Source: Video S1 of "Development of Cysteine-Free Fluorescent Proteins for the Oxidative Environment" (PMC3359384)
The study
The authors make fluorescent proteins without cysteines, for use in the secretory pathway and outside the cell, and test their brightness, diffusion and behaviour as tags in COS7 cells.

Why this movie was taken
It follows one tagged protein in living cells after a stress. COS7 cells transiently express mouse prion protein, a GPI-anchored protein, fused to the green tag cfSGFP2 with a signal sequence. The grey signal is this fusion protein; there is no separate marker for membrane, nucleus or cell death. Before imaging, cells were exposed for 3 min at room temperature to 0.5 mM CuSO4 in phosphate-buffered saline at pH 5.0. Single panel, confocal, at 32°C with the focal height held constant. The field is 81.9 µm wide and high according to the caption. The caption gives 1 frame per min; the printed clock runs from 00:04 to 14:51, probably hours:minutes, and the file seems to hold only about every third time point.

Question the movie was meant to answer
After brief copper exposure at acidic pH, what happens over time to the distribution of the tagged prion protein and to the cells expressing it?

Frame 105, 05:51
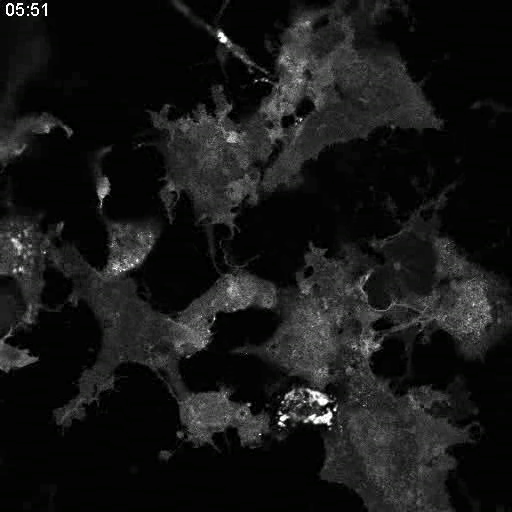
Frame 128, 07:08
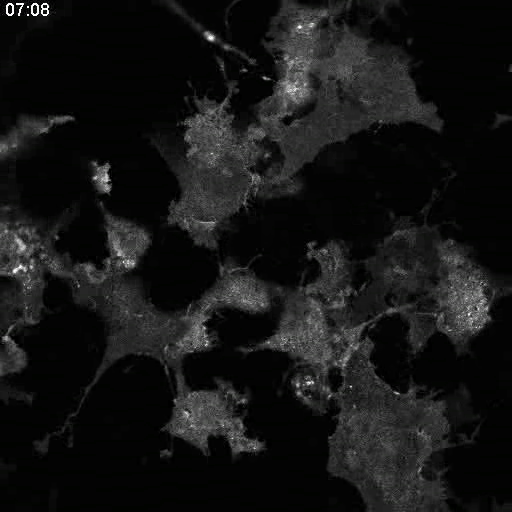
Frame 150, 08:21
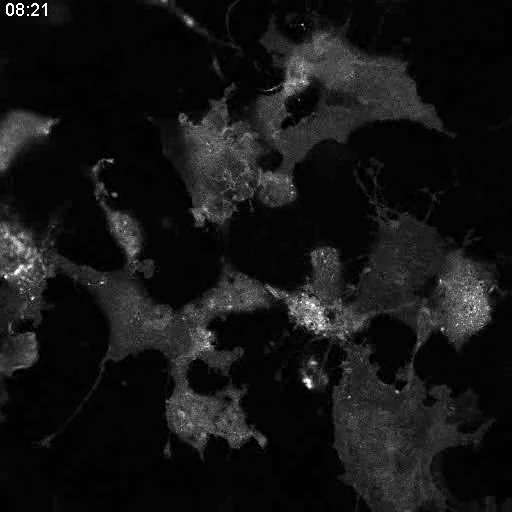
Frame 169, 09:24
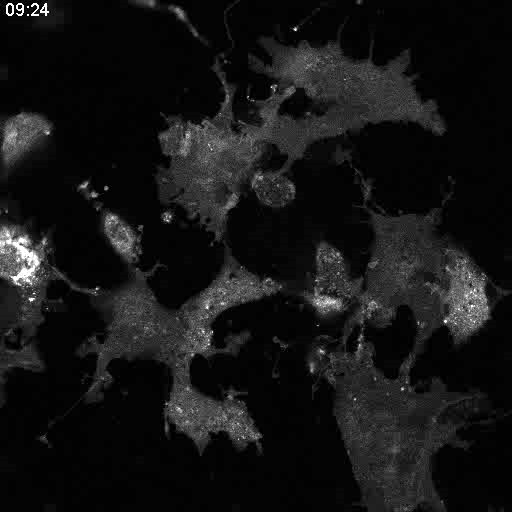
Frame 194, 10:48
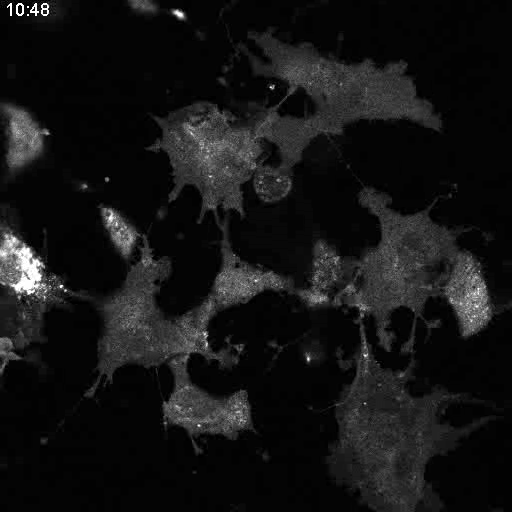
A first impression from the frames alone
One cell builds a very bright perinuclear store for hours, then collapses in minutes. Coarse puncta are visible by about 05:07, become an arc around a dim disc by 09:21 and a near-complete ring by 11:55. The footprint then falls sharply between 12:38 and 12:58. No other cell in view stores so much. Overload of ER, Golgi or endosomes before loss of adhesion is possible, as is an earlier common stress. The cell sits at the field edge, so some of the early gain may be its perinuclear region moving into view.

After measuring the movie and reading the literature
Edge cell brightens for hours, then collapses
After a brief copper and acid stress, one cell at the left edge becomes very bright around a probable nucleus over about eight hours and then shrinks to a small bright body in about 20 minutes, an event the authors already point out in the movie's legend.

What cannot be tested comes first. The movie has no organelle marker, no death dye and no copper-free partner, so compartment, death and cause are open. The full sequence was seen in one cell.

COS7 cells making a tagged prion protein were given a short copper and acid pulse and followed for almost 15 hours. A cell at the left edge brightens and then collapses, as the first reader said. Small bright spots appear beside a dim disc at about 04:30-05:00, become an arc, and form a near-complete ring by about 12 hours. Area above a fixed brightness rises from 50 to 2801 pixels. Between 12:38 and 12:58 its footprint falls from 3240 to 1429 pixels inside the field. Drift into view is not the main reason: a box moving with the disc still triples in brightness, stage drift is small and the rest of the field dims.

Whether this is a store is less certain. The disc brightened as much as its surroundings, and their mean ratio stayed near 1 from frame 92 to 224. The brightest flank pixels did pull away from the disc, by 28 grey levels at first and 149 at frame 188, before clipping and a probable focus step confuse matters. A contracting, thickening cell therefore explains part of the gain, and perhaps most.

The authors already report the event: death after internalization of large aggregates in some cells, at the 'left end'. I tested that route by tracking spots. Of 10 strong spots, 8 began near the disc and none at the left edge, and I saw no large aggregate being taken up. But spots moved inward more often than outward, 16 to 2, which leaves room for uptake of small material.

Store size and collapse cannot be linked. Two of two bright-ring cells shrank or faded; the second was bright from frame 1 and faded over about 47 minutes. Three store-poor cells also shrank by eye, and one of my earlier window counts was spoiled by the cell moving out.

Figs 6 and 7 show the same fusion protein but not this experiment. Others filmed mutant prion puncta growing and gathering near the nucleus in COS-7 cells, and fast perinuclear transit after ER stress. What remains new is the timing in one cell. My judgement: a confirmed observation, in the source paper, with the mechanism undecided.

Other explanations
1. Mostly optical: the cell contracts and thickens or focus shifts, bringing existing membrane into the plane. Probability 0.27. For: mean flank/disc stays near 1; focus-like step at 204-205; the right-edge cell also brightens (62 to 133) as it shrinks 4000 to 1148 px. Against: that cell's area times mean falls, about 248k to 153k, whereas the left cell's total rises several fold.
2. Authors' reading: large surface aggregates are internalised, then apoptosis. Probability 0.2. For: their caption; the inward bias, 16 to 2. Against: no large aggregate seen being taken up; only 2 of 10 strong spots began far from the disc. Most uptake could lie out of plane or out of field. The tracker is imperfect: an added spot was found in 52 of 60 frames, and linking was not tested.
3. Mostly moving into view. Probability 0.03. Against: a check.
Does store size drive collapse? Untestable and not supported. Both bright-ring cells shrank or faded (2 of 2), but three store-poor cells (upper left, centre, right edge) also shrank by eye. Centre window: 5074 to 366 px; right edge: 4000 to 1148 px. The centre window mixes cells. The upper-left window loss (2465 to 53 px) is partly the cell moving out of the window, since it reappears as a small bright body above it, so I withdraw that number as evidence.

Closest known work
PMC3359384 (source, passages opened): same event, read as aggregate uptake then apoptosis; no quantification found.
Nearest other paper opened, PMC3877647 (passages): GFP-tagged T182A mutant prion protein in COS-7 cells; puncta grow in number, intensity and size up to 12 h, with perinuclear accumulation. Differs: mutant protein, no copper, no plasma-membrane signal, lysosome and autophagy markers used; no linked collapse in the passages read.
PMC4121523 (passages): misfolded YFP-PrP reaches a perinuclear site 10-30 min after ER stress and clears by 60-120 min; much faster, followed by clearance.
PMC4847012 (abstract opening only, a check, not opened): mutant prion protein accumulates in the Golgi in stressed cells.
Left as new: only the measured timing of one cell.

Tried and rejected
Stage drift as cause: too small. Entry into view: rejected by the moving box. Departure from the field: rejected. General brightening: rest of field dims. Pure growth in place: narrowed, because spots moved inward 16 to 2. Ring-specific gain: not separable from cell-wide gain, mean flank/disc about 1 throughout. Upper-left window footprint as evidence of collapse: withdrawn, the cell moved out of the window. Late amplitude: abandoned because of clipping. Store size against time to collapse: too few cells. Scale: the disc is about 25-30 px by eye, 4-5 µm by the caption, small for a COS7 nucleus, so the scale or its identity is doubtful; areas are in pixels (inference).

